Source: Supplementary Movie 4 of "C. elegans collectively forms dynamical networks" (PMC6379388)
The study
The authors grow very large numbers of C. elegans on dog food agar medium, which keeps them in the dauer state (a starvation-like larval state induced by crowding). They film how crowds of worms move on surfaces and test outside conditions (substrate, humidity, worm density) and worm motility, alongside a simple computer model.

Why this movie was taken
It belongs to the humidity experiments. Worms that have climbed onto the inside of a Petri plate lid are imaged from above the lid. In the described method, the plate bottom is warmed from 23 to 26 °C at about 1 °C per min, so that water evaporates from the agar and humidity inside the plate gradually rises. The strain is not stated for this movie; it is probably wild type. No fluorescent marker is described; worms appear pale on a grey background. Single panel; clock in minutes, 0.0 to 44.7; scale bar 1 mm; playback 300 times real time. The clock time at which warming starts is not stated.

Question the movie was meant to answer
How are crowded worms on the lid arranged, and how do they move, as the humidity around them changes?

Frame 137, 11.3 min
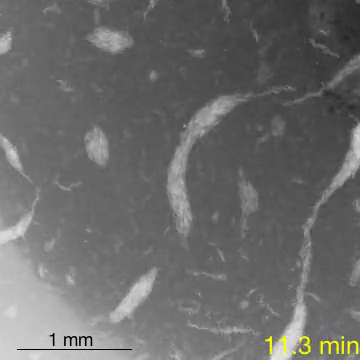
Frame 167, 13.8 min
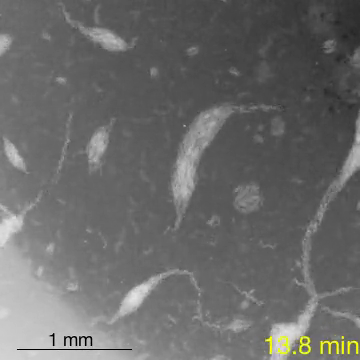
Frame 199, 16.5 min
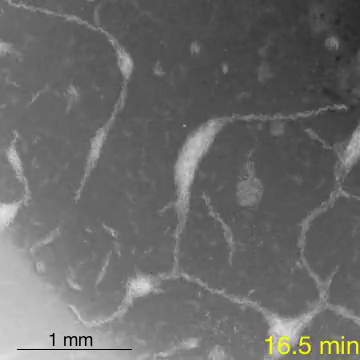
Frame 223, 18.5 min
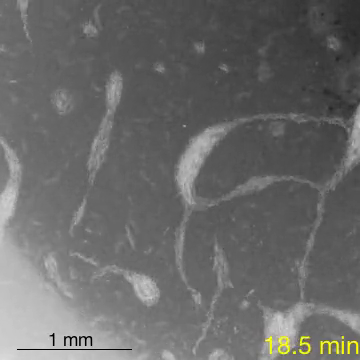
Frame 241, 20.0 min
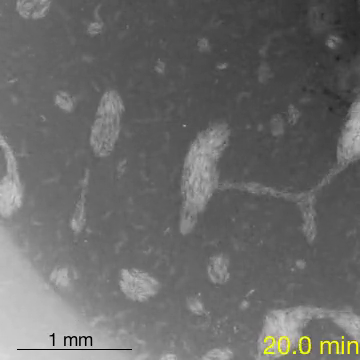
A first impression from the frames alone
Compaction and network rebuilding alternate several times during what should be a gradual humidity rise. Seen: groups are compact at about 11-13 min, reach out and reconnect at 15-18.5 min, retract at 19-24 min, send files again at 26-32 min, then retract into lasting discs from about 33-37 min. The retractions at 19-21 and 33-34 min include aggregates that are not touching. A smooth humidity ramp would predict one transition. Inference: either the lid moisture or temperature oscillates (heater control, condensation pulses), or the crowd has its own cycle, such as alternating dwelling and roaming, or oxygen/carbon dioxide feedback in dense clumps. The notes report the pattern but leave its cause open.

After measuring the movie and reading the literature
Resting worm clumps burst repeatedly, then regather
In two of two wild-type movies in which humidity should rise steadily, resting clumps of crowded C. elegans suddenly burst into arms within about 10-15 seconds and then regather; in the wider movie the bursts sweep across the lid, but whether touch between worms or local moisture sets them off is not settled.

When the air above crowded dauer larvae becomes moist, their network on the lid collapses into clumps. The first reader saw that in Movie 4 this is not a single step. That holds, in narrower form: arm length falls to a low at 12 min, rises fourfold by 16 min, almost vanishes at 20-26 min, rises weakly at 27-32 min and then is lost. There are two cycles, not several. The first is shared over much of the field; the second is local, and small untouched discs barely respond.

The wider wild-type Movie 3 shows what the cycles can consist of. Compact clumps mill quietly, then burst into a bristle of worm files within 5-10 s. The first wave moves from left to centre, then right and bottom, then top, over about three minutes. In the two clumps measured, the front covers 4-5 mm in about 10-25 s, faster than the paper's crawling speed of 87 um/s. Later, smaller waves start elsewhere at about 27 and 33 min. Movie 4 has one clear burst of this kind at 26.5 min; its earlier rebuilding was gradual.

The trigger is not established. Of six clumps examined in Movie 3, three burst soon after an arriving file touched them. One stayed bridged to active worms for about 115 s without bursting and burst only after the bridge detached; its neighbour burst with no fresh contact seen; one is unclear. Contact is thus neither sufficient nor shown to be needed. A moving moisture front, or sudden mechanical release of clumps held by water, remains open, and no humidity trace is available. A single heater pulse acting on all clumps at once fits the ordered sweep poorly.

The one mec-4(e1611) movie shows no bursts on a movie-specific scale, and light activation of mechanosensory neurons makes bundles arborise. This suggests touch sensing, but mutant crowds form thick connected bundles and holed sheets, not the same isolated clumps, so the comparison is confounded and rests on one plate.

The source paper says that aggregates 'largely fluctuated' before becoming still. Fig. 2b stops at 17.4 min and Supplementary Fig. 2 gives only stills. I found no account there of sudden bursts, their sweep or their speed, nor in the searches; the nearest other paper opened describes a food-driven wave. What is seen is the bursts and their spread; what remains untested is their cause.

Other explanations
1. Moving moisture or temperature front, local drying or condensation loosening the water film: fits the ordered sweep and the 2 aggregates without a fresh-contact trigger. Against: later waves start at different places and fronts follow clump shape. No humidity record. About 30%.
2. Capillary or mechanical release of a tensed clump (break of a bridge or meniscus): fits fast fronts and the top clump bursting just after its bridge detached (1 case). About 20%.
3. Heater or field-wide humidity oscillation as direct cause: would act on all clumps together; against, 3-min sweep with compact and burst clumps side by side and unequal gaps (8.0, 5.9, 3.7 min in Movie 3; about 11.5 in Movie 4). The field-wide first retraction in Movie 4 (r 0.50) speaks partly for it. About 10%.
4. Oxygen/carbon dioxide or dwelling-roaming timer: no evidence for or against. About 5%.
5. Imaging artefact: below 2%.

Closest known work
PMC6379388 (source, opened): nearest. Same movies; reports fluctuating aggregates before stillness, and light-driven bundle collapse and arborisation in other movies. Left as new: the abruptness (seconds), the repeat, the spatial sweep and the within-clump front speed. PMC13252393 (opened, passages): adult worms, network then a food-driven travelling wave; not bursts of resting clumps. Abstract or opening only, not opened: PMC6522220 (feeding aggregation and swarming), PMC6162336 (aversive mechanical stimuli raise arousal in single worms), PMC10523214 (worm blobs).

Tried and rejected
Contact as a sufficient trigger: rejected by the top aggregate. Automatic contact test: failed in 4 of 6 because masks merged. Strict periodicity: gaps unequal, only 2 cycles in Movie 4. Field-wide synchrony as proof of one driver: strong only in the first cycle. Frame-difference spikes as events: probable key frames. First mec-4 comparison used an absolute threshold unfair to a dimmer movie; redone with movie-specific scale: late jump activity max/median 1.8 in mec-4 against 11.9 (Movie 3) and 7.9 (Movie 4). Movie 4's ratio is inflated by its small field. mec-4 forms thicker connected bundles rather than isolated clumps, so the absence of bursts may reflect a different arrangement.

